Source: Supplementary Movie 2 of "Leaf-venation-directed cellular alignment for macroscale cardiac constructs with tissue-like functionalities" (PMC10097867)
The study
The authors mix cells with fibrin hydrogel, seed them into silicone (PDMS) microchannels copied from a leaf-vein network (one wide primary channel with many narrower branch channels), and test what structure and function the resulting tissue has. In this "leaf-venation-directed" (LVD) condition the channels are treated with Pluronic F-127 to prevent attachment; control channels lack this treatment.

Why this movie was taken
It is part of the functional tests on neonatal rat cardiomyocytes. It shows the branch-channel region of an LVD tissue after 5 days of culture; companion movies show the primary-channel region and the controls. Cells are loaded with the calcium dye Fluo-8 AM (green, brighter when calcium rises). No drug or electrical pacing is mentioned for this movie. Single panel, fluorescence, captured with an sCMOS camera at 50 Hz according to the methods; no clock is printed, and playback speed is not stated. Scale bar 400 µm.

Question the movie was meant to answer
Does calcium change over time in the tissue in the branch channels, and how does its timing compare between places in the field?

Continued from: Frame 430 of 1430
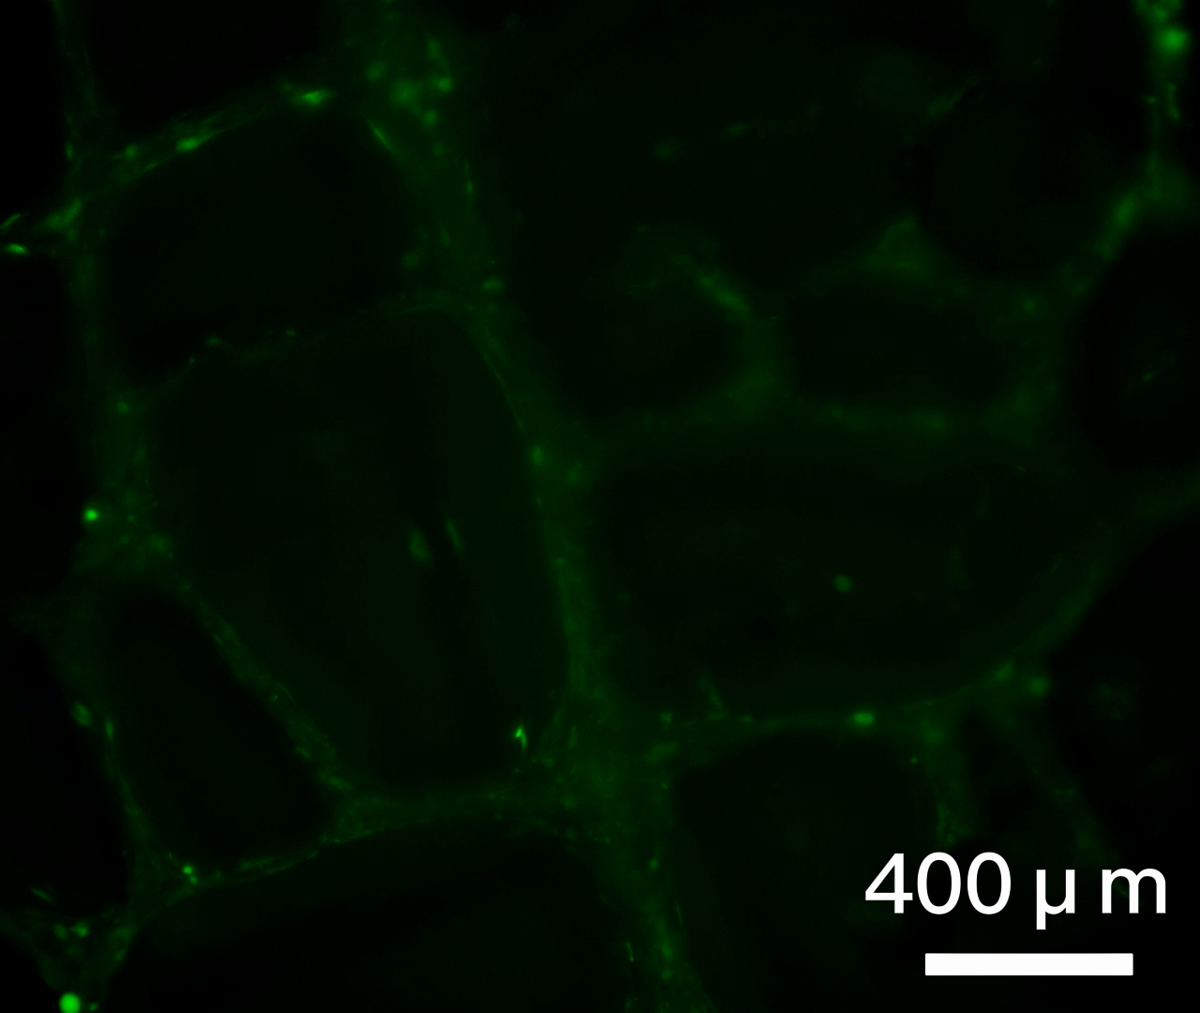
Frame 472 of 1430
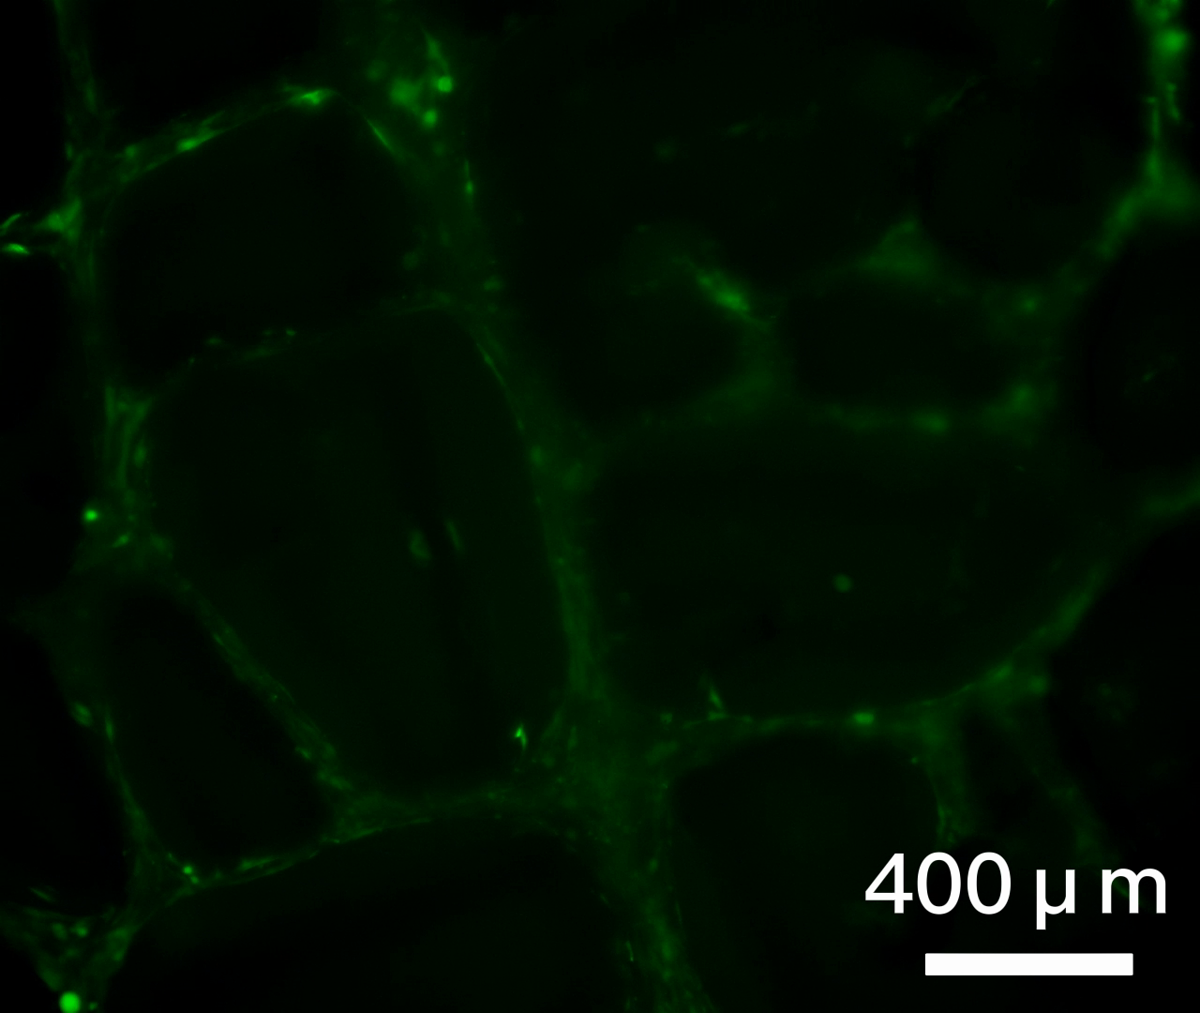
The cardiomyocytes fire a third coordinated beat. Its peak comes 19 images after the second's, so my projection from a regular 25-image rhythm was wrong. The interval varies, as is common when spontaneously active myocytes pace a culture without external stimulation.

The upstroke closely repeats the second beat's pattern: in its first image the upper junction and lower trunk are nearly full, the foot of the left strand is slightly behind them, and the small loop's far corner and the lower-right arc are only just past half. One image later those regions have caught up. The trunk then falls to about a tenth of its rise within four images, whereas the left and far-right strands keep a third and the loop's far corner about half. Because this recovery pattern recurs despite the shorter interval, it probably reflects lasting local differences in calcium handling, cell composition or tissue thickness. The same activation order on two beats makes conduction from the upper left toward the right likely, and the joint response of all branches again supports gap-junction coupling.

The pointed cell on the lower strand follows this beat too, while the isolated round cell stays flat, consistent with attachment to the network being needed to take part.

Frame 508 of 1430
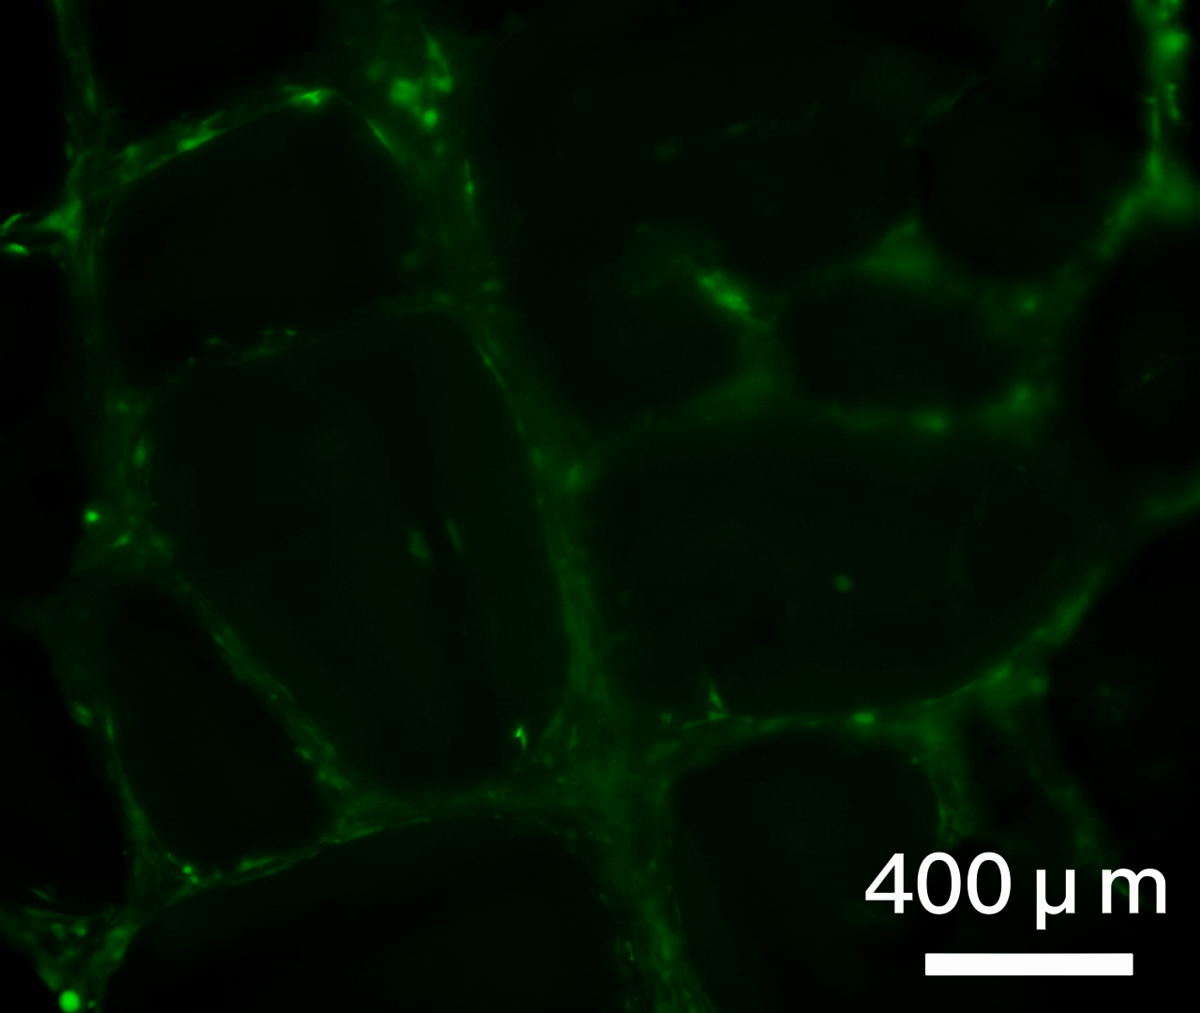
The cardiomyocytes fire a fourth network-wide beat only six images after the third's peak, while the left and far-right strands and the small loop are still clearing calcium. Fluo-8 climbs first at the upper junction, the strand joining it to the left strand and the lower trunk, and last on the right, then reaches its usual height everywhere in the next image. Three images later the trunk keeps about a fifth of its rise, while the lower-right arc and far-right strand keep about half.

The order resembles the two beats before it, so the same source probably fired early instead of a new one taking over. Triggered activity, in which spontaneous store release drives depolarizing sodium-calcium exchange, could do this. Intervals of 25, 19 and 6 images are roughly 4:3:1, so a faster pacemaker with intermittent block is also possible. If images were 20 ms apart, this beat would follow the last by 0.12 s, far faster than the 2.7 Hz maximum calcium cycling reported in neonatal rat monolayers at room temperature [PMC5943481], so the images are probably spaced more widely.

One cell at the mid-trunk junction peaks two images after the beat, as its neighbours fall.

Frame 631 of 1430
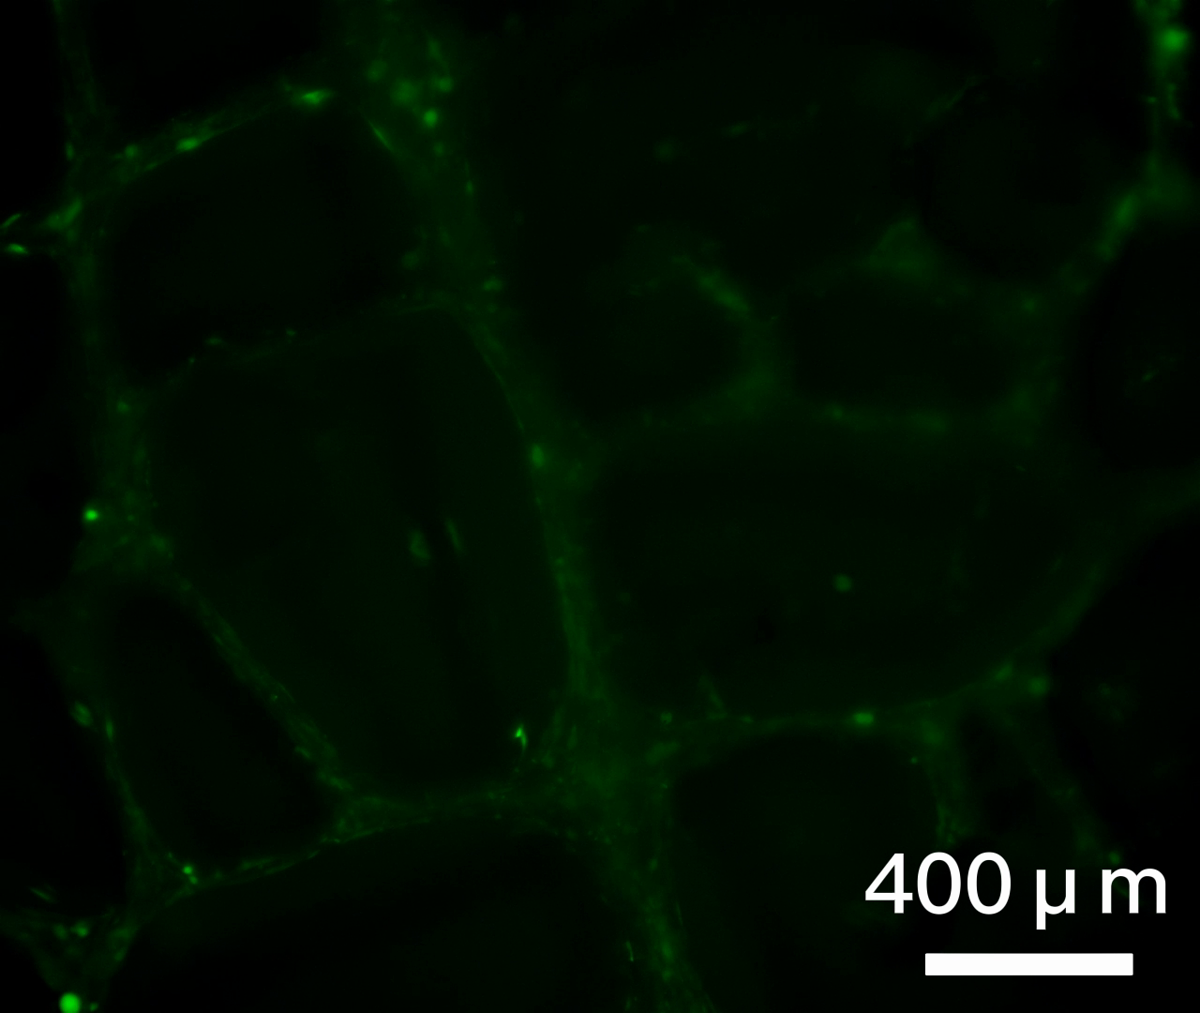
The cardiomyocytes clear the fourth beat's calcium and return to diastole. Around the small loop and far-right strand, Fluo-8 falls mostly within the first ten images, then nearly levels off, while the trunk, already nearer rest, changes less. The pointed cell on the lower strand fades with the network, and the isolated round cell stays flat.

No fifth shared transient appears by 20 images after the fourth peak. A steady six-image pacemaker would therefore have to fail about three times in a row, which weakens my intermittent-block idea without excluding it. One early beat followed by a pause fits a triggered or ectopic extra beat, perhaps one that reset the usual pacemaker.

At mid-trunk, a compact cell brightens late while the raised cell beside it dims. Neither change is followed here by a network-wide beat, so these remain local, poorly coupled or non-myocyte signals.

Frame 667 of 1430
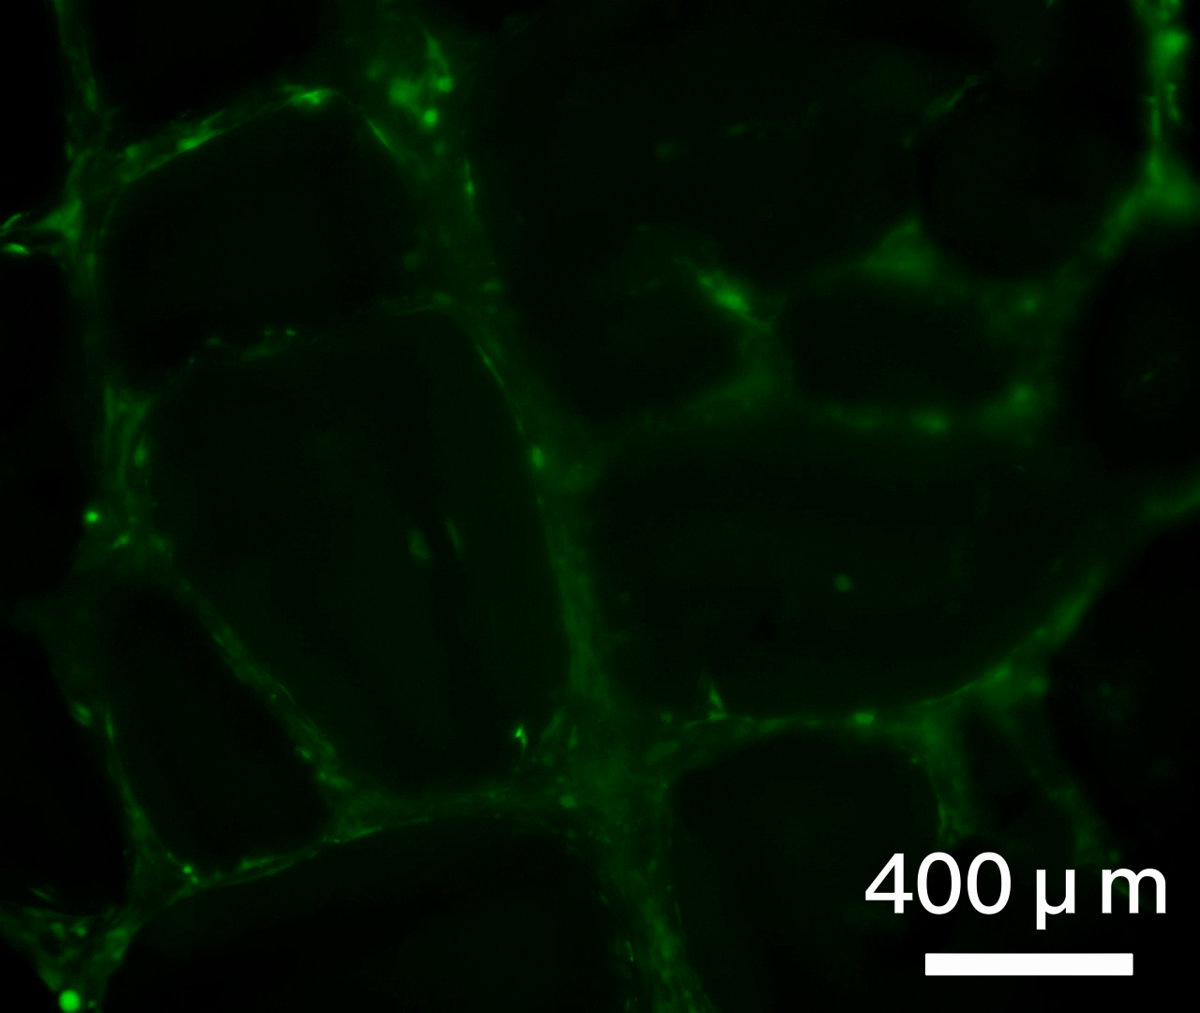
The cardiomyocytes fire a fifth network-wide beat, 22 images after the fourth's peak. In the first image of the rise, the junction at the foot of the left strand leads at about 45% of its amplitude, followed by the upper left strand and lower trunk at 31–36%, the mid trunk at about a quarter, the small loop at 10–18% and the far-right strand at only 6%; all are near full one image later. The wave therefore probably crosses from left to right, starting nearer the foot of the left strand, as in the first beat and unlike the three in between. At least two entry routes or pacemaker sites are likely; in murine ventricular cultures the site of origin typically lies at the edge and switches often [PMC9541716].

Three images after the peak, the trunk has lost about three quarters of its rise while the left and far-right strands keep around half, again pointing to lasting regional differences in recovery.

A 22-image pause is not close to a multiple of six, so my intermittent-block idea weakens further. The pause resembles the ordinary 19–25 image intervals, so the early beat may have reset the pacemaker, although irregular automaticity would look similar. Upper-junction cells rise with this beat and stay bright as the trunk falls, and the isolated round cell stays flat.

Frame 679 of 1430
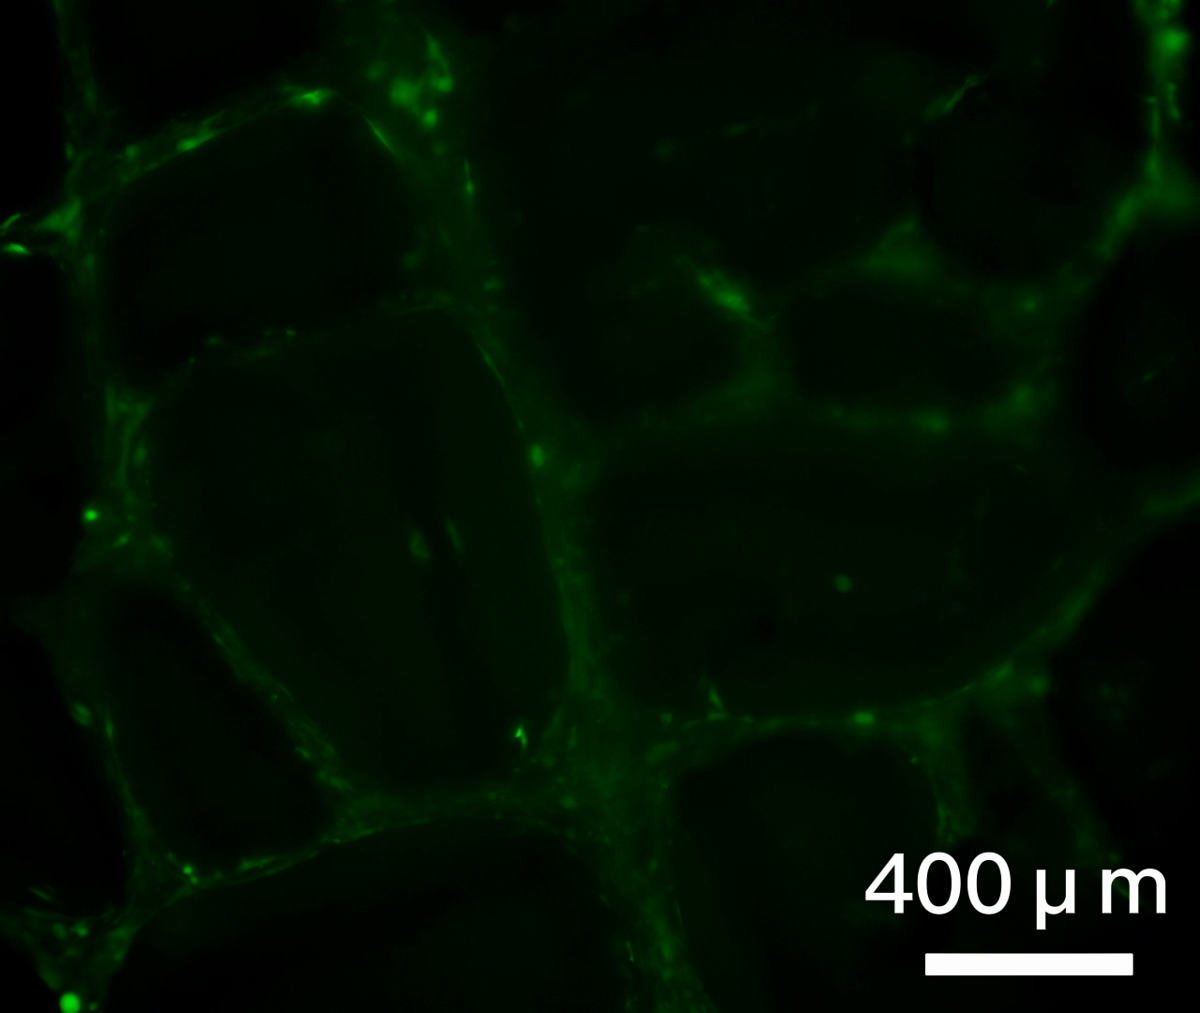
The cardiomyocytes are still pumping calcium down after the fifth beat, with this interval covering the third to fifth image after its peak. Fluo-8 falls around the small loop, along the far-right strand and in the lower-right arc, continuing through both steps, while the trunk falls less because it is already nearer rest. This is the same late regional recovery seen after earlier beats, consistent with SERCA and the sodium-calcium exchanger finishing more slowly there. The pointed cell on the lower strand dims with its neighbours, and the isolated round cell stays flat.

An elongated cell above the small loop, lying apart from the main strands, instead keeps brightening as the network relaxes. Its rise began about two images after the beat's peak and climbs gradually, unlike the one-image upstroke of the strands, so it is probably a non-myocyte or a poorly coupled myocyte releasing calcium on its own schedule.

No sixth beat has begun, but an early one like the fourth, six images after its predecessor, is not yet ruled out.

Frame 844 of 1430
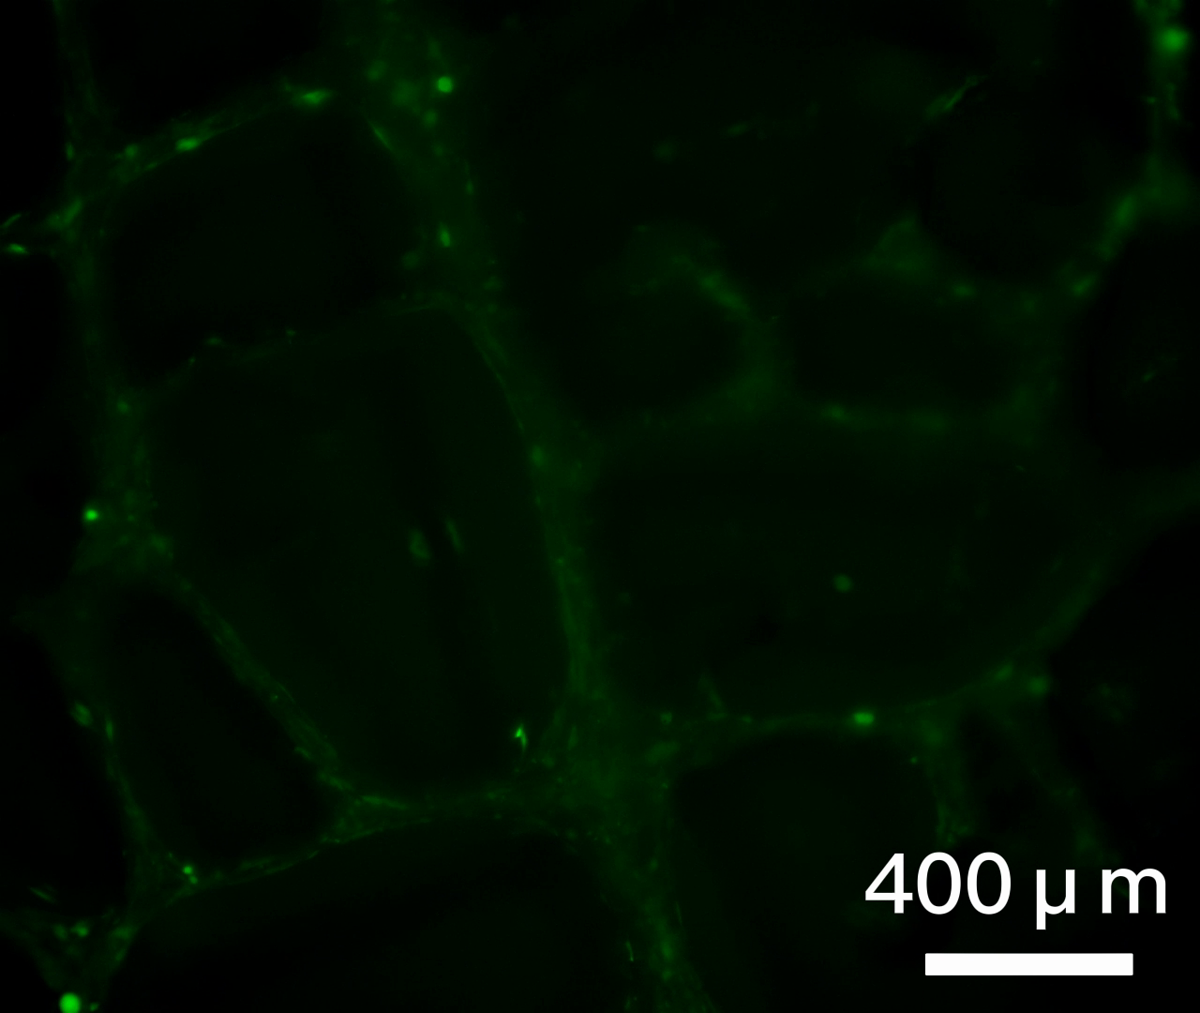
The cardiomyocytes finish clearing the fifth beat's calcium and stay in diastole. Fluo-8 falls in the small loop, far-right strand and left strand mainly over the first five to ten images, then hardly changes, and the pointed cell on the lower strand dims with them. No shared transient appears by 28 images after the fifth peak. An early beat like the fourth would have re-brightened the network at the start of this interval, yet it kept dimming, so that possibility is out. This is already the longest pause seen, which favours irregular automaticity over a steady pacemaker reset by extra beats.

Individual cells stay active during the pause. The elongated cell above the loop reaches its peak and begins a slow decline. One cell on the far-right strand and one in the upper trunk brighten and stay raised; near the end, single cells on the loop's upper and lower strands brighten while their neighbours remain at rest. Their calcium rises do not spread, so they are probably local store release in poorly coupled myocytes or non-myocytes.

